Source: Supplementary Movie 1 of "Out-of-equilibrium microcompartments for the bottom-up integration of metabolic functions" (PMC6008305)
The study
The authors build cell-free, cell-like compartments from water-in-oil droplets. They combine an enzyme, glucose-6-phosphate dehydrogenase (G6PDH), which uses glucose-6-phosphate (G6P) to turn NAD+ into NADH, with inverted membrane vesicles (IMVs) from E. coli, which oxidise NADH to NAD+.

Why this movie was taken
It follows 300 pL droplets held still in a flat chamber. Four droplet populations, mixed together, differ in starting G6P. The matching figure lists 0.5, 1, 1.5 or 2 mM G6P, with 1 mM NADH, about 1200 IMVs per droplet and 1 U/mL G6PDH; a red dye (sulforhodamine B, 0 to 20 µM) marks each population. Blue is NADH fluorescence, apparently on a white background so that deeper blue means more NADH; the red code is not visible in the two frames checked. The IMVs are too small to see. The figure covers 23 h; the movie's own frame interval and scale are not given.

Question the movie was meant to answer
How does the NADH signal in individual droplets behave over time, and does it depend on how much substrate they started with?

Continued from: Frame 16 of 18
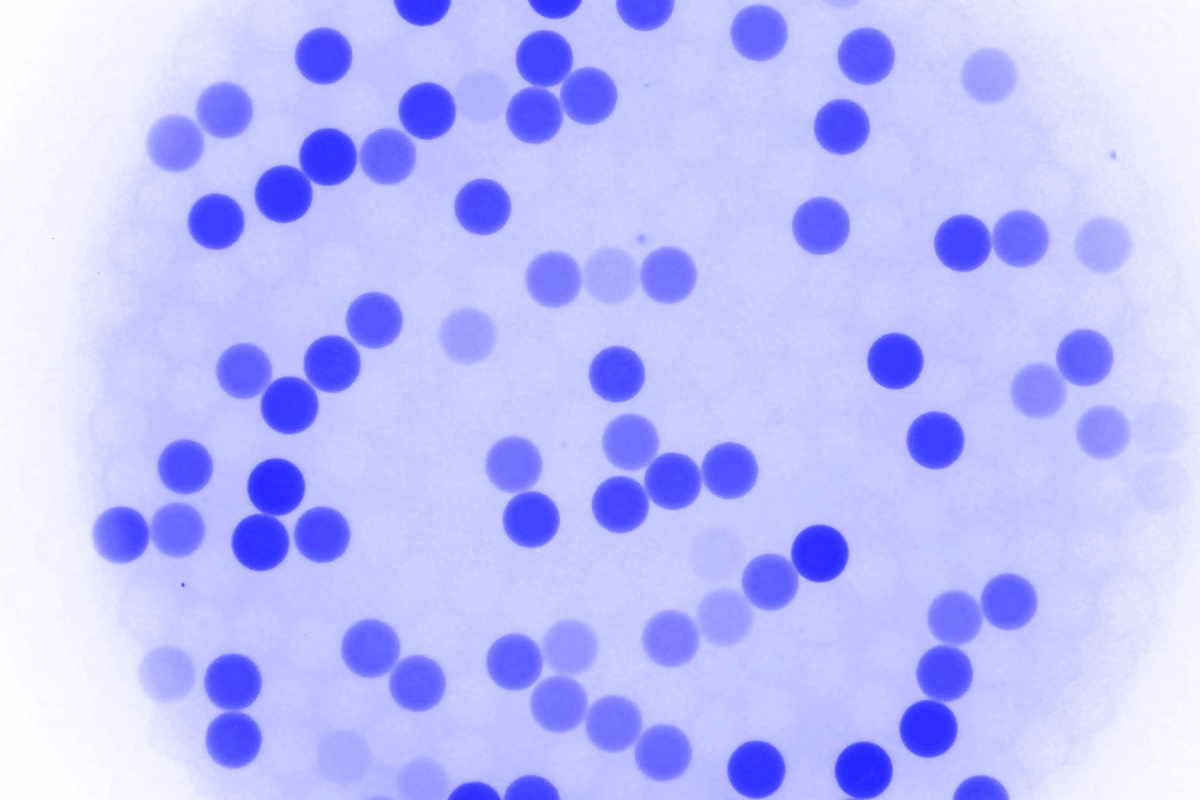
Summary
Each droplet runs a small redox cycle. E. coli vesicles oxidise NADH, and G6PDH remakes it from NAD+ by spending G6P, so NADH stays high, out of equilibrium, only while fuel lasts. Times are frame numbers, because the interval is not given, and it is probably not constant.

At frame 1, NADH was uniformly high. By frame 3, about a fifth of the droplets were in net oxidation, and by frame 5 they were nearly spent, while not quite half of those still clearly visible were declining. That second set had almost all reached the oil signal by frame 9, when a third, smaller group was fading. The third group was nearly exhausted by frame 13, as decline spread through the remaining droplets.

This last wave was gradual and uneven. At frame 16 about 60 of 190 measured droplets still held NADH, but at frame 17 only eight did, and only two kept more than half their signal. So large a drop in one step, followed by almost no change to frame 18, most likely reflects a long gap in recording rather than a sudden burst of oxidation. No droplet was seen to regain NADH once it had fallen.

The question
Individual droplets hold a high NADH plateau, then decline to near the oil signal, at different times even when touching. Half of the signal is gone near frame 4 in the first set (42 droplets), near frame 6 in the second (66), and from about frame 9.5 onward in the rest, where the third and last groups have no clean boundary. By frame 18 nearly all are empty; the companion movie of the same field runs one frame further and shows only a trace in the last bright droplet.

Successive waves are what four G6P doses should produce, with more fuel delaying net oxidation. A droplet formed when a fading droplet fused with a full one emptied between the first and second sets, as pooled fuel would predict. The movie therefore answers the first half clearly but the dependence on substrate only partly. The dye code is not visible, so no droplet can be assigned its dose; the later groups overlap, intensities are uncalibrated and seem compressed near the top, and the plateau may hide small losses. Reading the dye would be needed to link dose to plateau length directly.

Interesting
First, late droplets scatter more, but partly in proportion: the time from frame 1 to half signal varies by about 7%, 9% and 10% in the first three sets, if frames are evenly spaced and the third set is cut correctly. That fits a timer with a fixed percentage error. Random loading of about 1200 vesicles should give only about 3%, so clumped vesicles or uneven mixing are possible; moderately confident. Test: label vesicles and compare their amount with plateau length within one dye class.

Second, the decline becomes shallower with time: peak losses were about 30% of the starting signal per frame in the second set and about 10% in the last wave before the gap. Late members of the third group faded almost as slowly as last-wave droplets in the same frames, which points to elapsed time, such as ageing vesicles, or to changed frame spacing, more than to fuel dose. Residual G6PDH regeneration could add to it. Low to moderate confidence. Test: age vesicles before adding NADH, and measure late oxidation with and without G6PDH.

Third, touching droplets keep different NADH levels: by frame 16 the middle of a row of three had lost about three quarters of its signal while both partners kept just over half. NADH exchange must be slow, but G6P or oxygen exchange is untested. Confident for NADH only. Test: pair NADH-loaded with NADH-free droplets without vesicles, repeat for G6P, and add an oxygen sensor.

